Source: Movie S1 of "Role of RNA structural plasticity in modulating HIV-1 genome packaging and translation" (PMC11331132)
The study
HIV-1 transcripts begin with either one (1G) or three (3G) guanosines after the 5' cap. The authors compare how RNAs with these starts, and mutants of the 5' leader, fold, are packaged and are translated.

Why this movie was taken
It is an example of the live-cell competitive translation assay. Human HEK 293T cells were cotransfected with two full-length NL4-3 proviral plasmids (env, vpr and nef inactivated). U3 promoter mutations make one produce 3G RNA encoding Gag-CFP and the other 1G RNA encoding Gag-YFP. Both also express mCherry from the nef locus, a fluid-phase marker for tracking cells. Labels read mCherry, YFP and CFP from left to right; mCherry is shown red in the left panel. In the last frame only that panel is visible, so whether all panels run together throughout is unsure. Widefield, 20x objective; images every 30 min for 48 h, imaging begun about 4 h after transfection; playback given as 7 frames per second. CFP was normalised for detection differences. No clock or scale bar is visible in the frames checked.

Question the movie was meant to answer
How do the Gag-CFP and Gag-YFP signals compare over time in cells carrying both viruses?

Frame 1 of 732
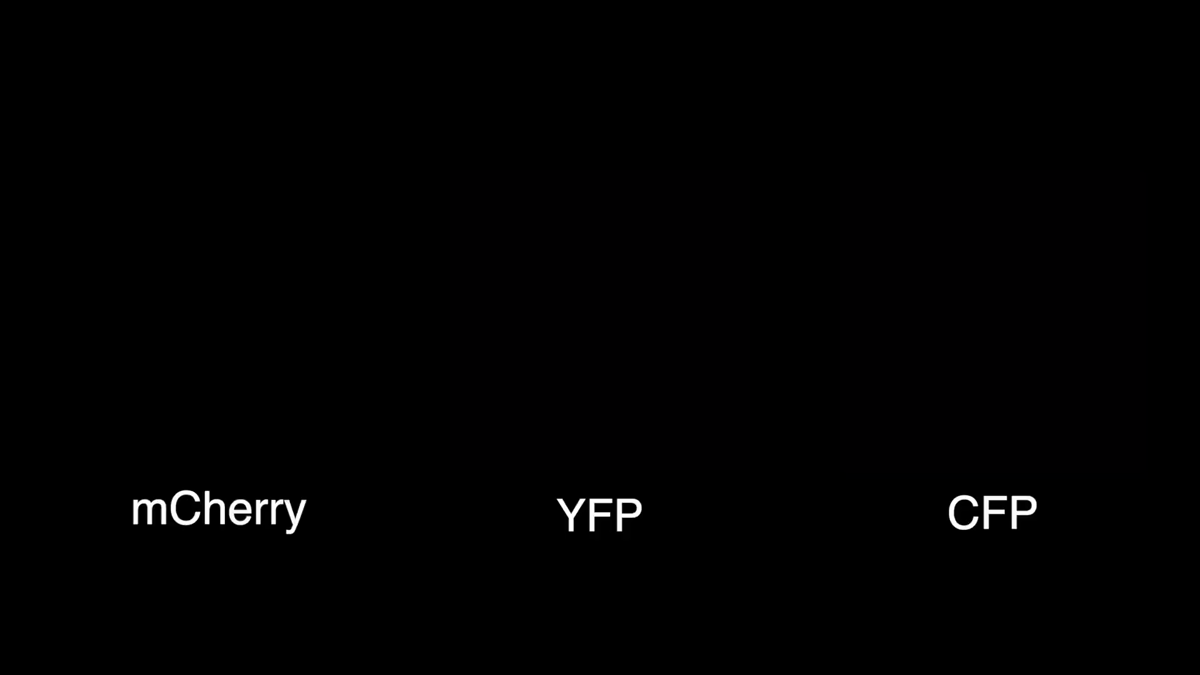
The HEK 293T cells here carry two competing HIV-1 proviruses, and neither has yet made detectable Gag: Gag-YFP and Gag-CFP are dark. The image rhythm, one new image about every 7.5 frames, places this at the first time point, about 4 h after transfection. The darkness therefore probably reflects the time needed for plasmids to reach the nucleus, Pol II to transcribe them, and fluorophores to mature. The mCherry clip starts a few frames later, so its blank panel says nothing yet, and unlabelled cells are invisible anyway.

In HIV-1 generally, Tat amplifies transcription from the viral promoter, and fully spliced RNAs, including nef-type messages, leave the nucleus first. Gag comes from unspliced RNA, which needs Rev for export, so mCherry could precede Gag. Gag is made in the cytosol and assembles at the plasma membrane.

That unspliced RNA can serve as mRNA or genome. Other work indicates that 1G RNA folds so that its cap and splice donor are sequestered and its dimerization element is exposed, whereas 3G RNA exposes its cap and is translated more efficiently, although either can serve as mRNA (PMC11998490). Here both RNAs share one cell's ribosomes and initiation factors, with 3G reporting as Gag-CFP and 1G as Gag-YFP. More CFP would fit better 3G translation, although RNA abundance, plasmid dose and detection also affect the signals.

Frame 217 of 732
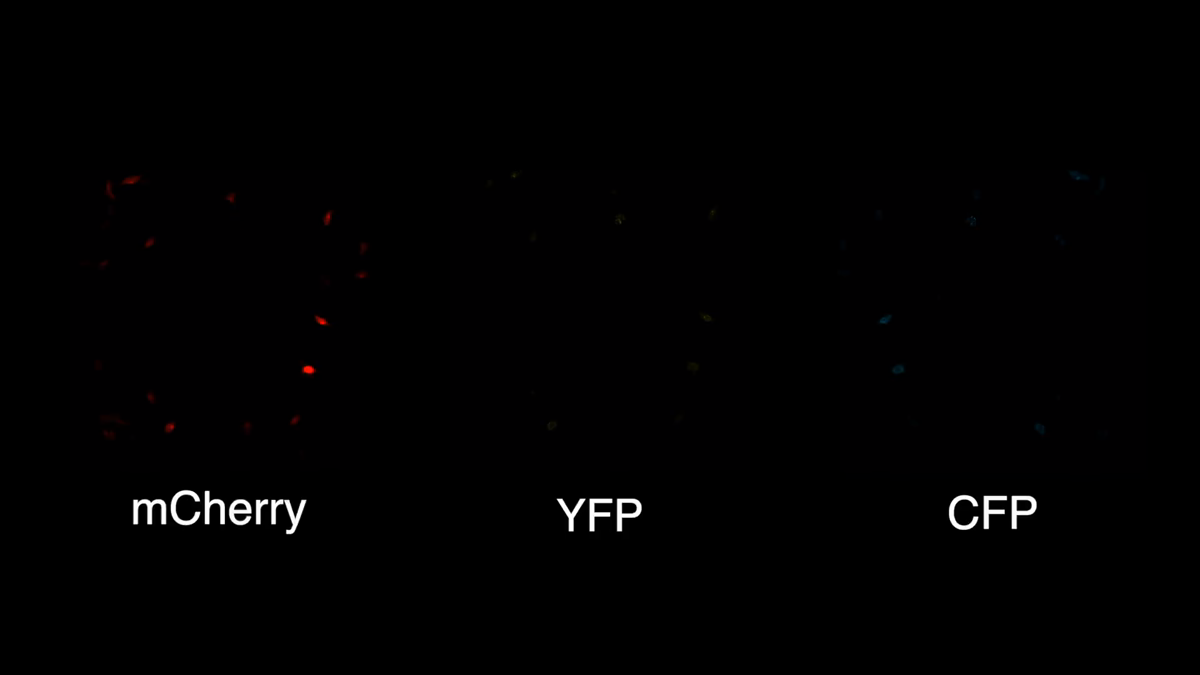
The transfected cells have now switched on their proviruses and are building up viral protein, at very different times from cell to cell. One cell lights up alone at about 13 h after transfection, two more follow about 2 h later, and then many more show mCherry. All three founders brighten steeply within a few hours, consistent with Tat amplification, though plasmid dose probably sets much of the spread.

The brightest cells carry both Gag-YFP and Gag-CFP, so both RNAs are being translated in the same cytoplasm (the CFP panel is left-right mirrored, which matters for matching cells). Each founder shows mCherry before Gag, by about an hour or less. CFP is about twice as bright as YFP in the first founder, as better 3G translation would predict, but display scaling prevents a firm ratio. Many mCherry cells show little Gag, fitting early nef-type messages or simply weaker detection.

The first founder then loses essentially all its mCherry from one 30-minute image to the next, while speckled Gag of both colours stays exactly where it sat. The dim cell just above it was already there, so this was not a short move. It probably died and leaked soluble mCherry, leaving assembled or membrane-bound Gag behind.

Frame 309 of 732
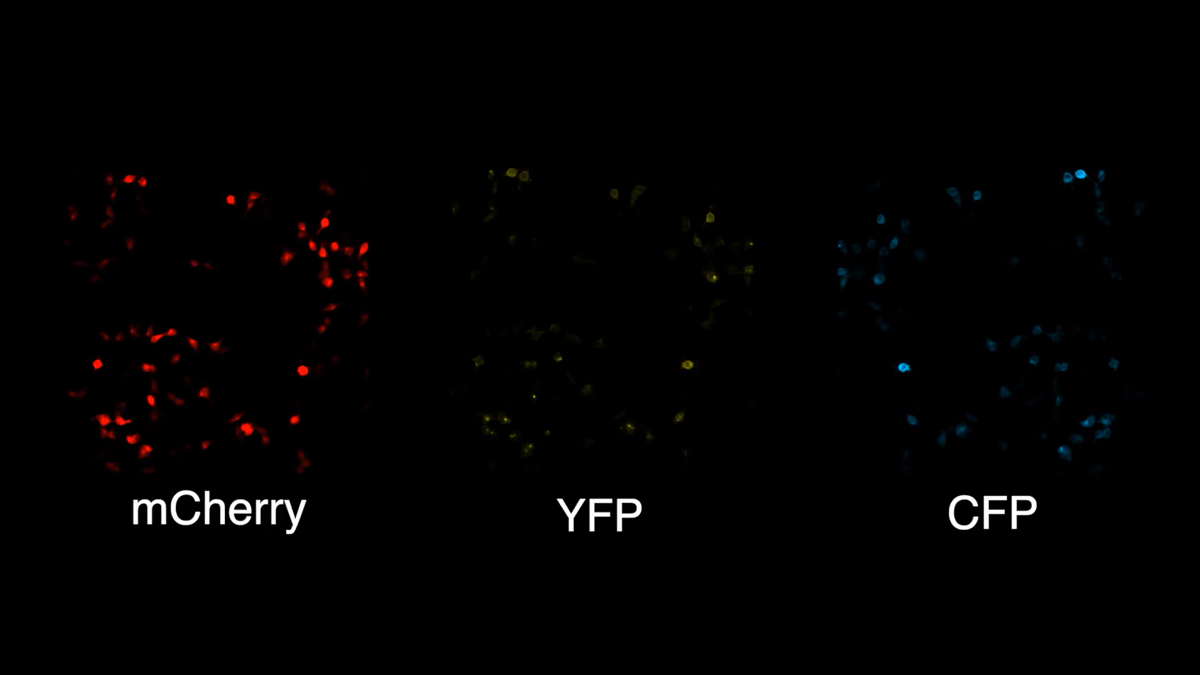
The cells have moved from scattered early expression to viral protein synthesis across much of the transfected population. Many more cells turn on mCherry, then brighten. The cluster near the upper right, mostly mCherry-only before, now carries both Gags, so Gag was trailing mCherry. This fits early nef-type messages followed by Rev-dependent export of unspliced RNA, although weaker Gag detection would also delay it.

Gag-CFP and Gag-YFP rise together in the same cells, so the 3G RNA does not shut out the 1G RNA. CFP is the brighter of the two in nearly every co-expressing cell, typically about twofold, as expected if 3G RNA is translated better, but display scaling still limits the comparison. In the brightest cells Gag forms rings around a darker centre, consistent with exclusion from the nucleus. YFP also shows compact bright spots, often one per cell. The companion movies show such YFP spots whichever RNA carries the tag, so they probably belong to the YFP label or its detection rather than to 1G RNA.

Four early expressers become compact, then lose their mCherry within about one image while faint, speckled Gag remains and fades over hours. This strengthens the case for death and leakage, perhaps from viral or transfection toxicity.

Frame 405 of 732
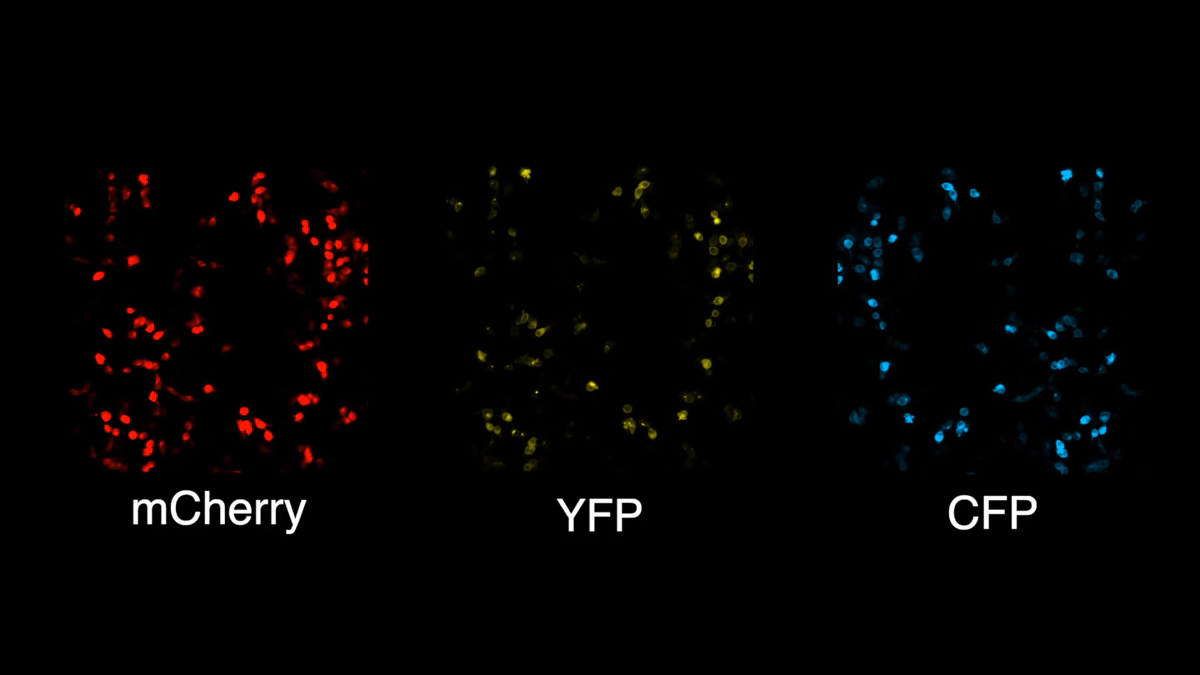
Viral protein is now accumulating faster than cells are being lost: new cells keep switching on, and those already expressing grow brighter in all three reporters. Gag-YFP rises about fourfold across the field, from faint in most cells to readily visible in many, and Gag-CFP rises by nearly as much. The 1G RNA is therefore still being translated alongside the 3G RNA, with no sign that either excludes the other. CFP stays about twofold brighter in most cells, but these signals show accumulated protein, not translation rate.

In the upper right cluster, Gag-YFP forms clearer rings around dark centres, fitting a growing cytosolic and membrane pool kept out of the nucleus. A pair of elongated cells beside the upper gap stays dim in mCherry while others brighten. It is not weak for Gag, though: its left member gains clear Gag-CFP, so the balance between the nef-locus reporter and Gag differs between cells, perhaps through plasmid mix or splicing.

Several cells lose mCherry abruptly, among them a bright, compact cell left of centre, again suggesting death or detachment. Another compact cell nearby stays bright throughout, so rounding alone does not predict loss.

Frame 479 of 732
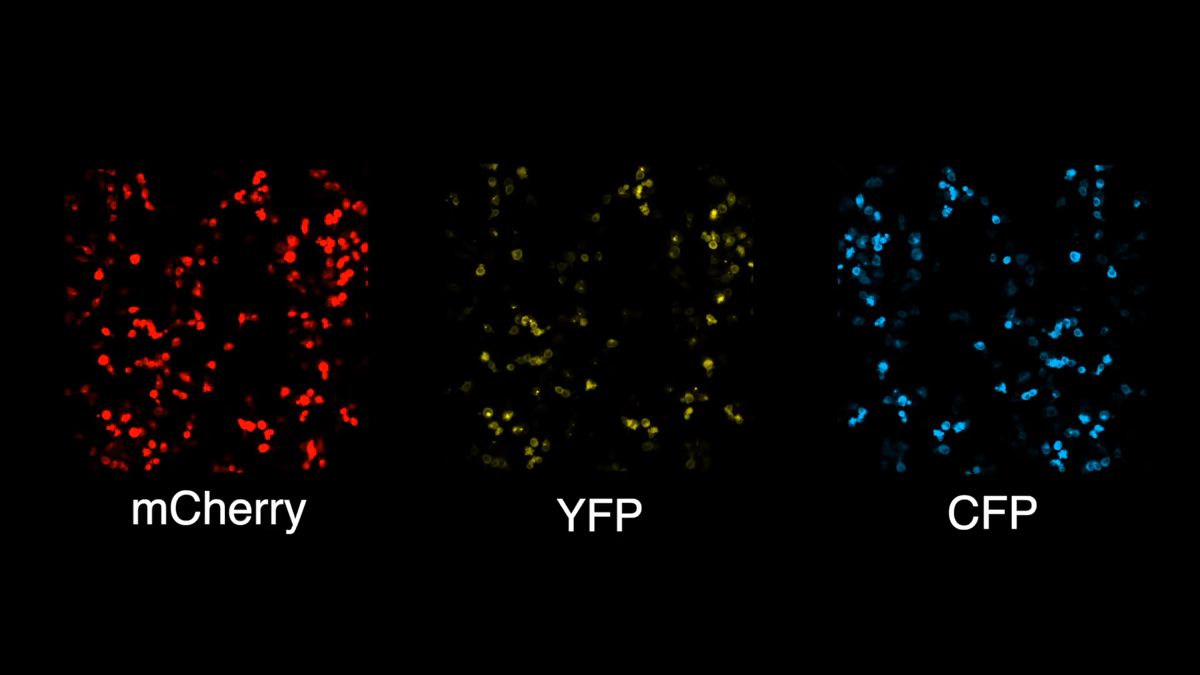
Late-starting cells are now joining the expressing population, so the lag before viral expression varies widely even within one culture. In the sparse centre, a cell dark at the start of the interval switches on mCherry, brightens steadily and gains a dimmer neighbour, while both Gags there remain faint. That repeats the earlier mCherry-before-Gag order, though detection sensitivity could still contribute.

The elongated pair noted earlier rounds up. In its left member Gag-CFP more than doubles and becomes one of the strongest signals nearby, while mCherry rises by only about half, and YFP forms a faint ring. Cells thus differ in how much Gag they hold for a given amount of mCherry. Rounding also concentrates signal in widefield, so not all the gain need be new synthesis.

Across the field, Gag-YFP and Gag-CFP keep rising together, with CFP still about twofold brighter: continued co-translation, with a probable 3G advantage.

Several bright cells become lobed, including one in the upper right cluster. This resembles blebbing and supports toxicity, but they retain mCherry, so their membranes have probably not yet ruptured. One bright cell at the edge of that cluster does vanish, losing mCherry and nearly all of both Gags together, which fits detachment better than leakage.

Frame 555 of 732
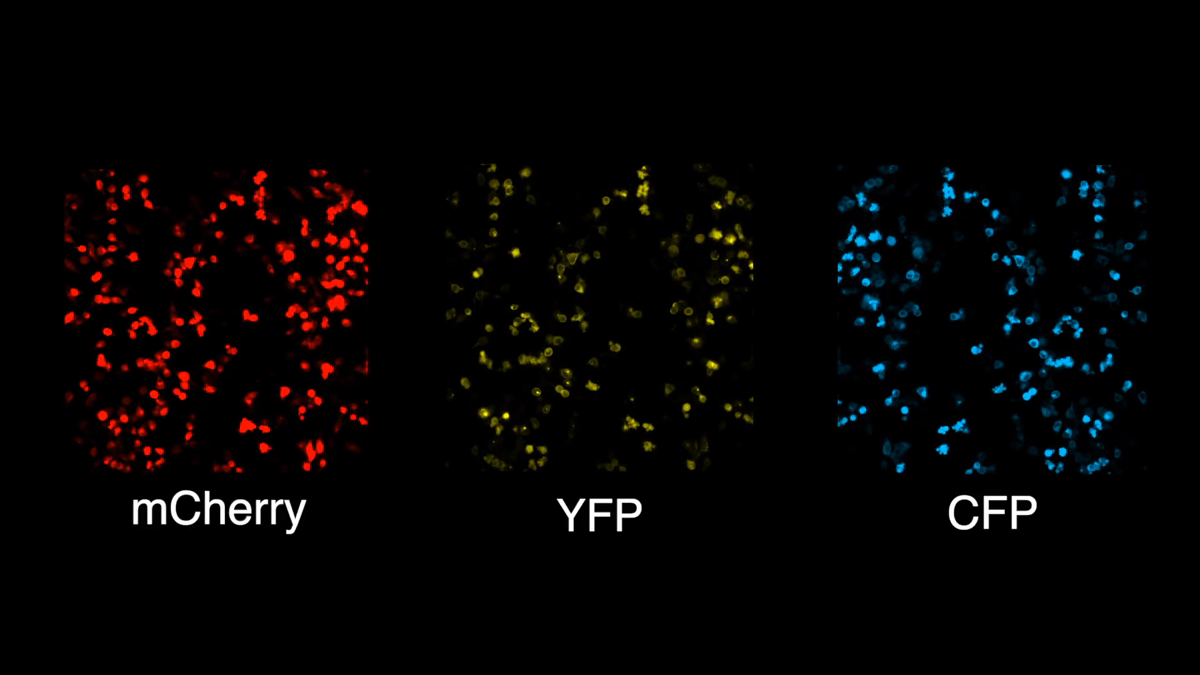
Cells that started late are now catching up in Gag synthesis. In the central pair, the dimmer partner's mCherry rises to match its neighbour's, and Gag-YFP and Gag-CFP, both faint before, become readable there. A loose group left of the upper gap follows the same course: its mCherry brightens and both Gags form clear rings around dark centres. This supports mCherry leading Gag, probably through early spliced messages followed by Rev-dependent export, though weaker Gag detection could still mimic the lag.

Both Gags advance in the same cells, so 1G RNA keeps being translated even where the 3G product still looks stronger.

Cell loss continues alongside. Low in the field, right of centre, one cell of a tight group becomes lobed, dims in mCherry over several frames, then disappears while neighbours stay bright. This slower fade suggests gradual leakage or loss of focus as it detaches, rather than sudden rupture. New, dim mCherry cells appear in the upper gap, so recruitment continues despite these losses.

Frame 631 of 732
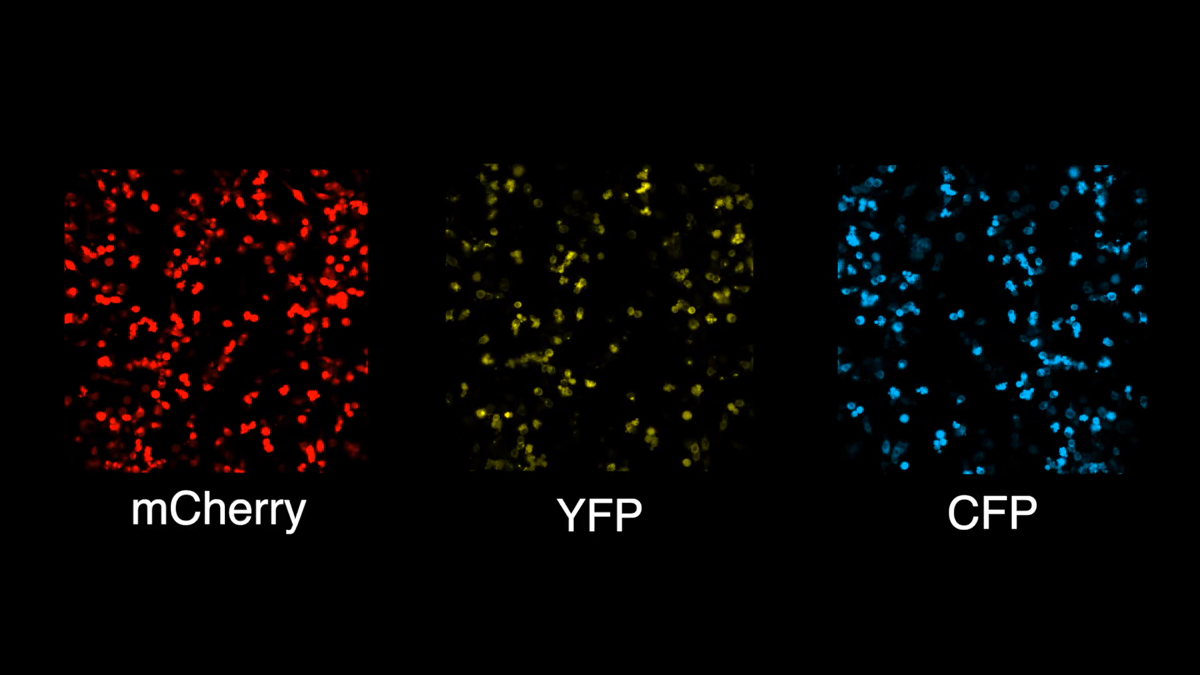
Cell damage is now conspicuous, but new expression still outpaces it: more cells carry mCherry than before, and all three reporters rise by a further tenth to a fifth across the field. Left of the upper gap, the group that had formed clear Gag rings contracts into smaller, rounder and increasingly lobed cells. Its Gag-YFP rings close into compact bright spots, probably because rounding stacks cytoplasm over the nucleus in widefield, so the added brightness need not be new synthesis. Right of the gap, a smooth, elongated cell breaks into a cluster of mCherry-positive lobes late in the interval, resembling apoptotic blebbing, although no death marker confirms it. A large bright cell above it holds its mCherry, then dims quickly to a diffuse patch, consistent with leakage or detachment.

A few compact cells also disappear completely, with mCherry and both Gags gone together. Early dying cells left Gag speckles behind, so these cells more likely lifted off whole than leaked in place.

Recruitment continues meanwhile: a file of dim cells below the centre brightens in mCherry, with little Gag yet visible. Surviving cells still hold both Gags, with CFP about twofold brighter. Continued co-translation fits, but stable Gag could also persist, so accumulated signal and rounding now make translation harder to read than earlier on.

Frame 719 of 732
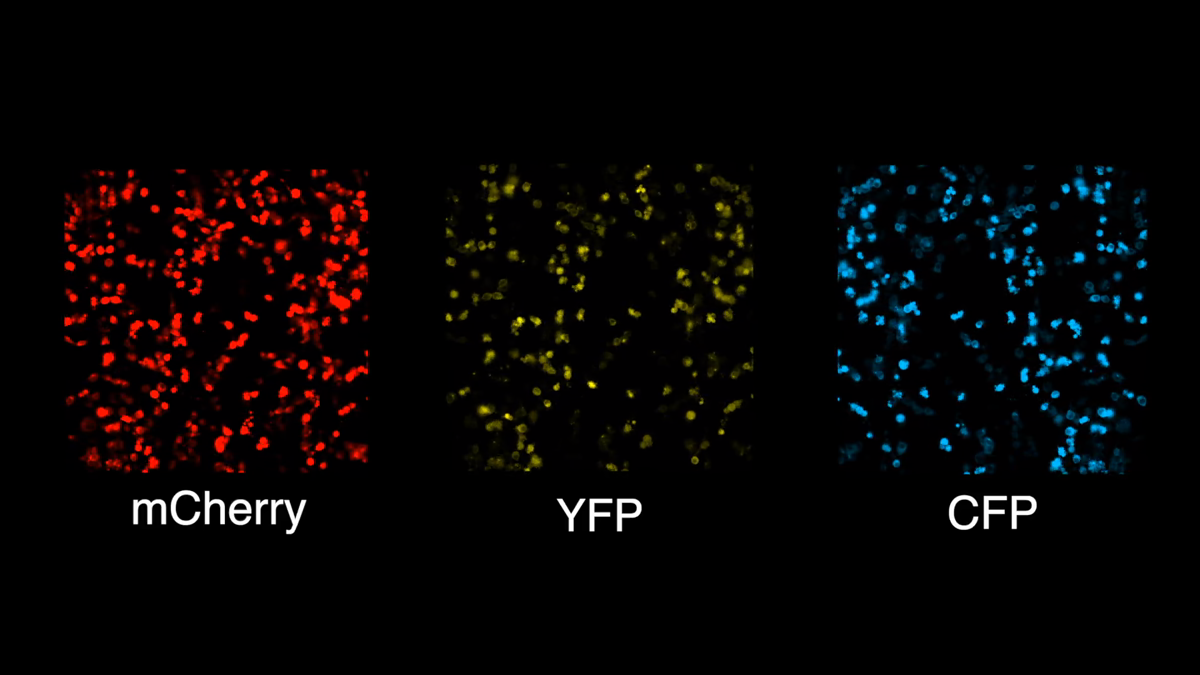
Accumulation is slowing but has not stopped: over about 6 h mCherry across the field rises by about a fifth, Gag-CFP by about a seventh and Gag-YFP by about a tenth. New dim mCherry cells keep filling gaps, so recruitment still exceeds loss, while damage trims the older, brighter cells. The smaller gain in Gag than in mCherry fits these newcomers, which show mCherry before much Gag.

In the upper central cluster, a bright clump breaks into smaller rounded bodies; Gag-YFP and Gag-CFP dip together by about a sixth within an hour or two, then partly recover, while mCherry holds. Both Gags changing together points to cell damage or detachment rather than one RNA displacing the other.

Right of the central gap, a compact cell holds its mCherry for most of the interval, then fades into a diffuse patch, again suggesting leakage or lifting out of focus. Left of the gap, a bright clump breaks into small lobes that keep mCherry, so membrane integrity probably outlasts blebbing.

The late file of cells below centre now shows faint Gag of both kinds, extending the mCherry-before-Gag order. CFP is still about twofold brighter than YFP in nearly all co-expressing cells, consistent with a 3G advantage without exclusion of 1G.

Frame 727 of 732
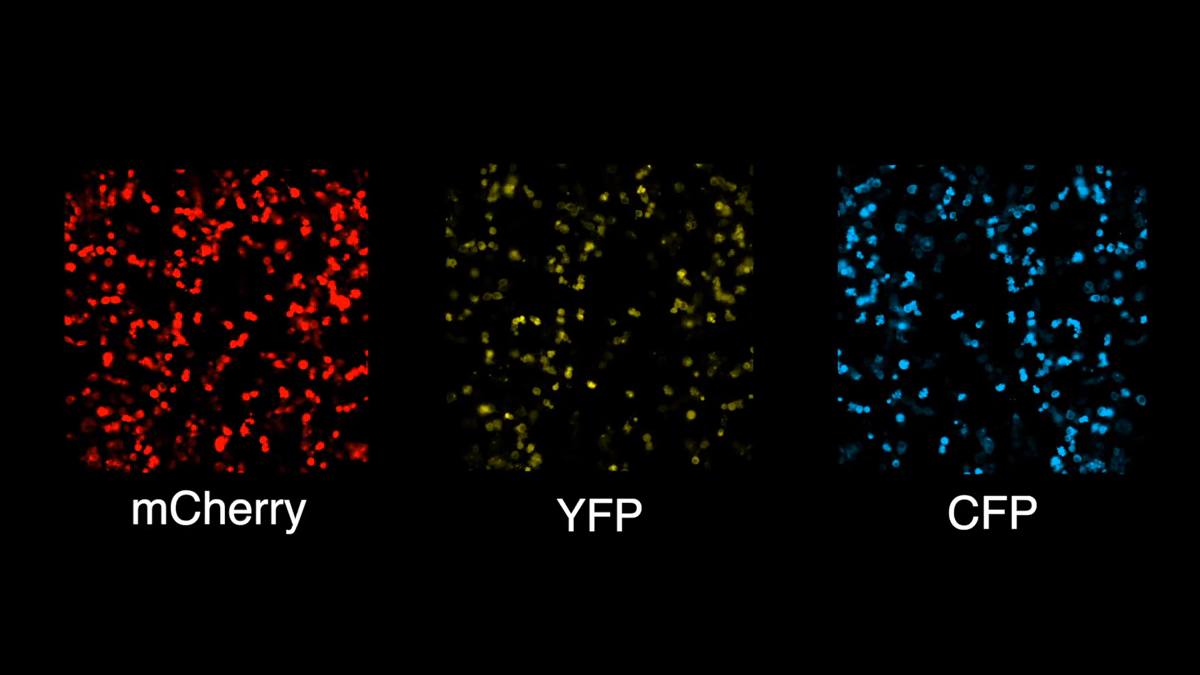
The culture barely changes, with no new burst of expression and no abrupt loss of a bright cell. This stretch adds only one new 30-minute image, so the small change is what slow late accumulation predicts and cannot by itself show a plateau. The few changes come from damage: left of the central gap, a compact cell breaks further into small mCherry-positive pieces, while a lobed clump just above it spreads slightly. Both keep mCherry, so fragmentation still seems to precede leakage.

Gag-YFP and Gag-CFP persist in largely the same cells, each within about 2% of its level an image earlier, and CFP remains visibly stronger. Neither signal is replacing the other, which fits both RNAs having been translated side by side, with a probable 3G advantage. Because existing Gag would look equally steady, this image cannot show whether translation continues.

